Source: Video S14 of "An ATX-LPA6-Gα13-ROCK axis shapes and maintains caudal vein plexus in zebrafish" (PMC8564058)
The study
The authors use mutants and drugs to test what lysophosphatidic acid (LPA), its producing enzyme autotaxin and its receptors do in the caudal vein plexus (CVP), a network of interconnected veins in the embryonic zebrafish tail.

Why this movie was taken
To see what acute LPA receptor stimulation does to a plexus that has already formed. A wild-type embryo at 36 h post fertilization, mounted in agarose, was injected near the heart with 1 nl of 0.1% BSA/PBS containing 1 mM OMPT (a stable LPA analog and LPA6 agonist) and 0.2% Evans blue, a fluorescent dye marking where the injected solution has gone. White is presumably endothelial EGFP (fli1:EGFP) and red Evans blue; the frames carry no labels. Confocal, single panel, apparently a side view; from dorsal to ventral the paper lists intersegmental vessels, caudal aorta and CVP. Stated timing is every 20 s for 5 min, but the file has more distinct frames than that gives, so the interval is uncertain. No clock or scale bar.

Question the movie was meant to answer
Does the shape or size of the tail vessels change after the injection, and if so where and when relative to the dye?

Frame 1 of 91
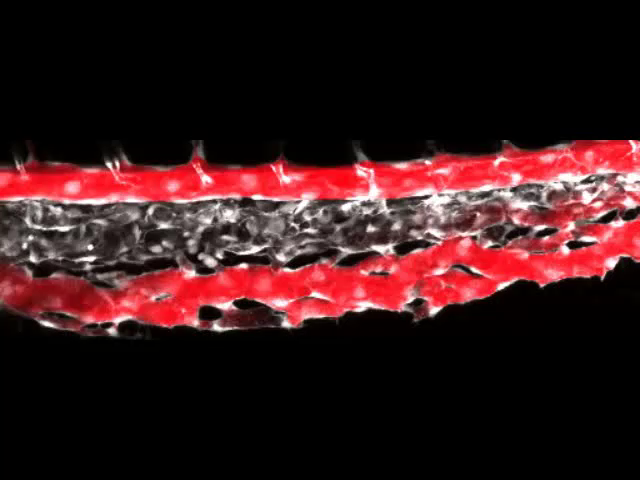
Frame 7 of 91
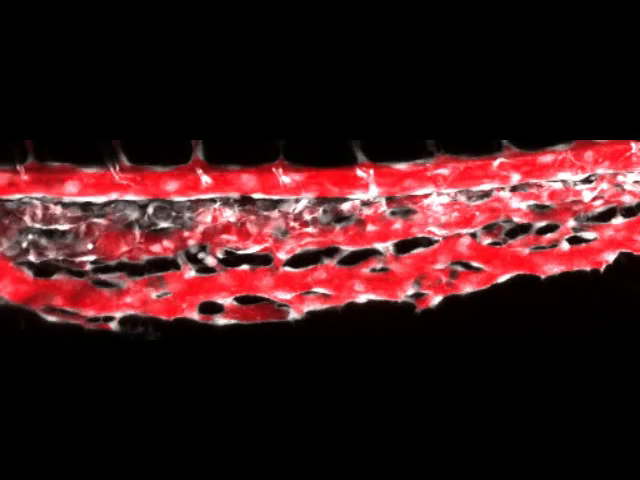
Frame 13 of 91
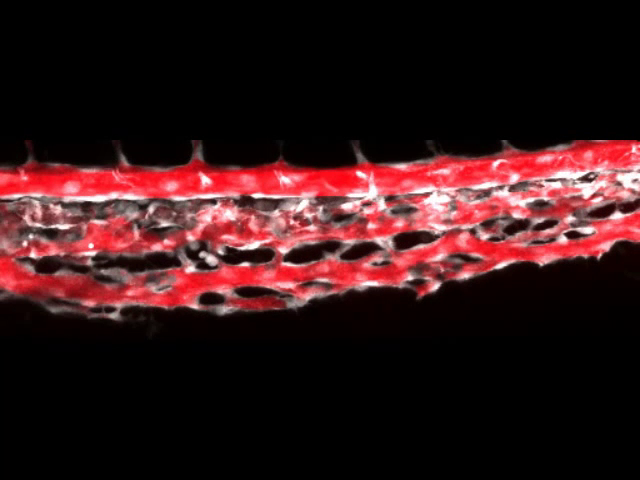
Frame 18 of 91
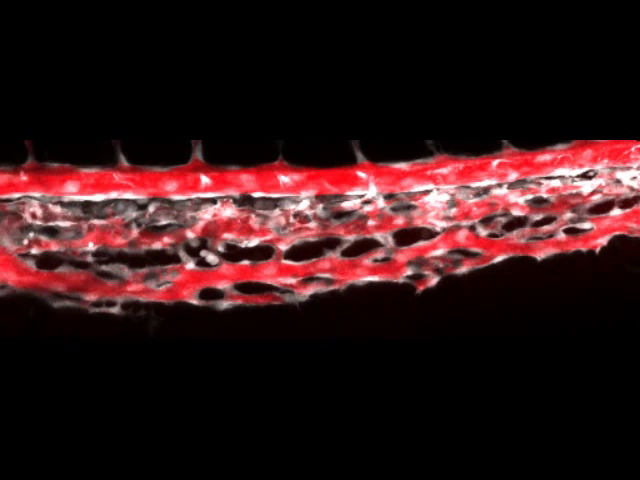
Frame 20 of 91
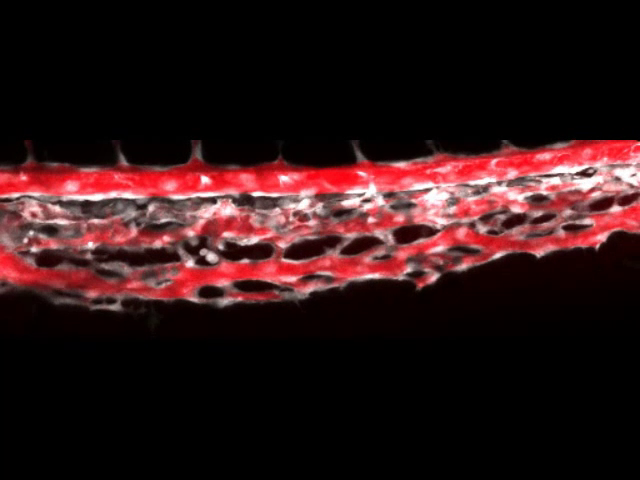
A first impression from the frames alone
Fast, mostly venous narrowing that holds without closing. Seen: the ventral venous wall moves toward the aorta in decreasing steps after dye arrives, and about 70% of the movement is done by frame 18. The veins stay open, while mid-tail aortic width changes by only about a tenth. The vehicle embryo described in the notes narrows less and recovers. Established: LPA6 signals through G12/13-Rho in other endothelia. Inference: veins with little mural support may be set to a new calibre by endothelial tension within a minute. Lower venous pressure remains possible. There is no pre-injection baseline, and one embryo per condition was seen.

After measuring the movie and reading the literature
Known drug-induced vein narrowing, aorta narrows less
In one zebrafish embryo, the tail veins narrowed by about a quarter within about two minutes of an injected LPA-like drug arriving and stayed open, while the aorta narrowed less; the authors already report this constriction and its dependence on LPA6 and Rho kinase.

Tests that could not be run come first. Venous tension, pressure and heart rate were not recorded, the movie has no dye-free frame, and only one embryo per condition was seen. The cause is therefore inferred.

The narrowing itself is real. The file holds 16 distinct images, which fits 20 s steps over 5 min. Measured from the aortic wall to the ventral edge, the plexus of this one embryo falls to 0.81 at 60 s and 0.76 at 140 s and is 0.78 at 300 s. About 77% of the loss is complete by 60 s. The main veins stay open. Held frames show almost no motion and a synthetic compression is recovered.

'Mostly venous' holds in degree. In four of four windows the main ventral vein falls to 0.58-0.66, the dorsal plexus to 0.73-0.78 and the aorta to 0.84-0.91 at 60 s. The paper itself says the aorta contracts. 'Holds' is mixed: the main vein re-widens by 0.06-0.10 in four of four windows and the plexus hardly does.

Several measurements speak against a simple drug effect. The vehicle embryo dips to 0.91 before recovering to 0.98. Its ventral vein also dips before its plexus, in three of three windows, so that order is not drug-specific. The Rho kinase-inhibited embryo still narrows to 0.82-0.86, and the double mutant drifts to 0.845 by its last image.

Endothelial contraction is still the better reading for the lasting part. Lasting narrowing occurred in two of two unblocked drug embryos (0.78 and 0.63) and zero of two vehicle embryos, and was weaker in two of two blocked embryos. In the other unblocked embryo, narrowing began 18-26 s after local dye in nine of ten tail blocks, with one slightly early block, although the aorta had filled earlier. A general fall in pressure would not be expected to do that. The inhibited embryo's smaller narrowing also follows dye, so this points to something in the injected solution and not to Rho kinase specifically.

The source paper, the nearest known work, reports the fast constriction, the weaker vehicle response, aortic constriction, and receptor and Rho kinase dependence with 3-4 embryos per group (Fig 6, Fig S11). It therefore already ran most of the suggested refutations. What is left is quantitative detail from one embryo. Fig S11's 0 s panel lacks the dye seen in movie frame 1; I could not resolve why.

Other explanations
A. Lower venous pressure or altered flow alone. For: the vehicle plexus dips to 0.91 when aortic dye is lowest, and recovers with it; S14 aortic dye falls until 220 s and then rises as the main vein re-widens; mutant and Rockout embryos also narrow somewhat. Against: in vehicle the aorta WIDENS about 10-12% while veins narrow (3 of 3 windows), with OMPT it narrows (4 of 4); the dye-ordered spread in S16. About 12% as sole cause of the lasting narrowing, about 60% as a contributor to the first minute. Heart rate would decide; not available.
B. Drift, focus change or bending. For: about 5 px drift, some GFP blurring. Against: drift subtracted, graded flow, smaller vessels in Fig S11B sections. About 2%.
C. Dye fading or display. Against: green channel and tracked features used. About 2%.
D. Tissue squeeze or swelling. For: ventral gaps shrink and total dark area falls early. Against: the four followed gaps inside the plexus enlarge. About 4%.
E. Aortic constriction starving the veins. For: the aorta narrows 9-16%. Against: in S16 narrowing follows dye in the vein after the aorta has filled. About 8% as main cause.

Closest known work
PMC8564058 (opened; source) is nearest: same embryo, same rapid CVP constriction with CA constriction, mutants and ROCK inhibitor. Left as new: only the numbers for time course and for the different vessels, from one embryo.
PMC12848307 (opened at passages): circumferential endothelial actomyosin constricts zebrafish intersegmental vessels over days and is also seen in the CVP; same kind of mechanism, much slower, no LPA.
PMC11632009 (opened at passages): axial mural cells mature around 72 hpf; tail artery and vein both shrink after 2 h of tricaine-reduced flow; supports the flow rival, on hours.
PMC11241118 (search abstract only): LPA dilates or constricts mouse aortic rings depending on the endothelium.
PMC4657331 (search abstract only): LPP3 limits LPA6 signalling in endothelial cells.
PMC10393062 (search abstract only): optogenetic Rho control of endothelium, about barrier strength.

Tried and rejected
First aortic tracing followed the wrong line. Red half-maximum aortic width was unreliable beside dye-filled veins and biased by saturation. A flow script for all movies printed nothing and was replaced by block cross-correlation. Two of seven aortic windows in a check jumped and were excluded. The first S16 timing used a hand-set wall and half-dye times: 15% narrowing preceded half-dye in 4 of 9 blocks and tied in one. It was rerun with a tracked wall and dye onset, which still has 1 of 10 early blocks. The earlier double-mutant value (0.92) stopped at the 16th image used; the whole file goes to 0.845.

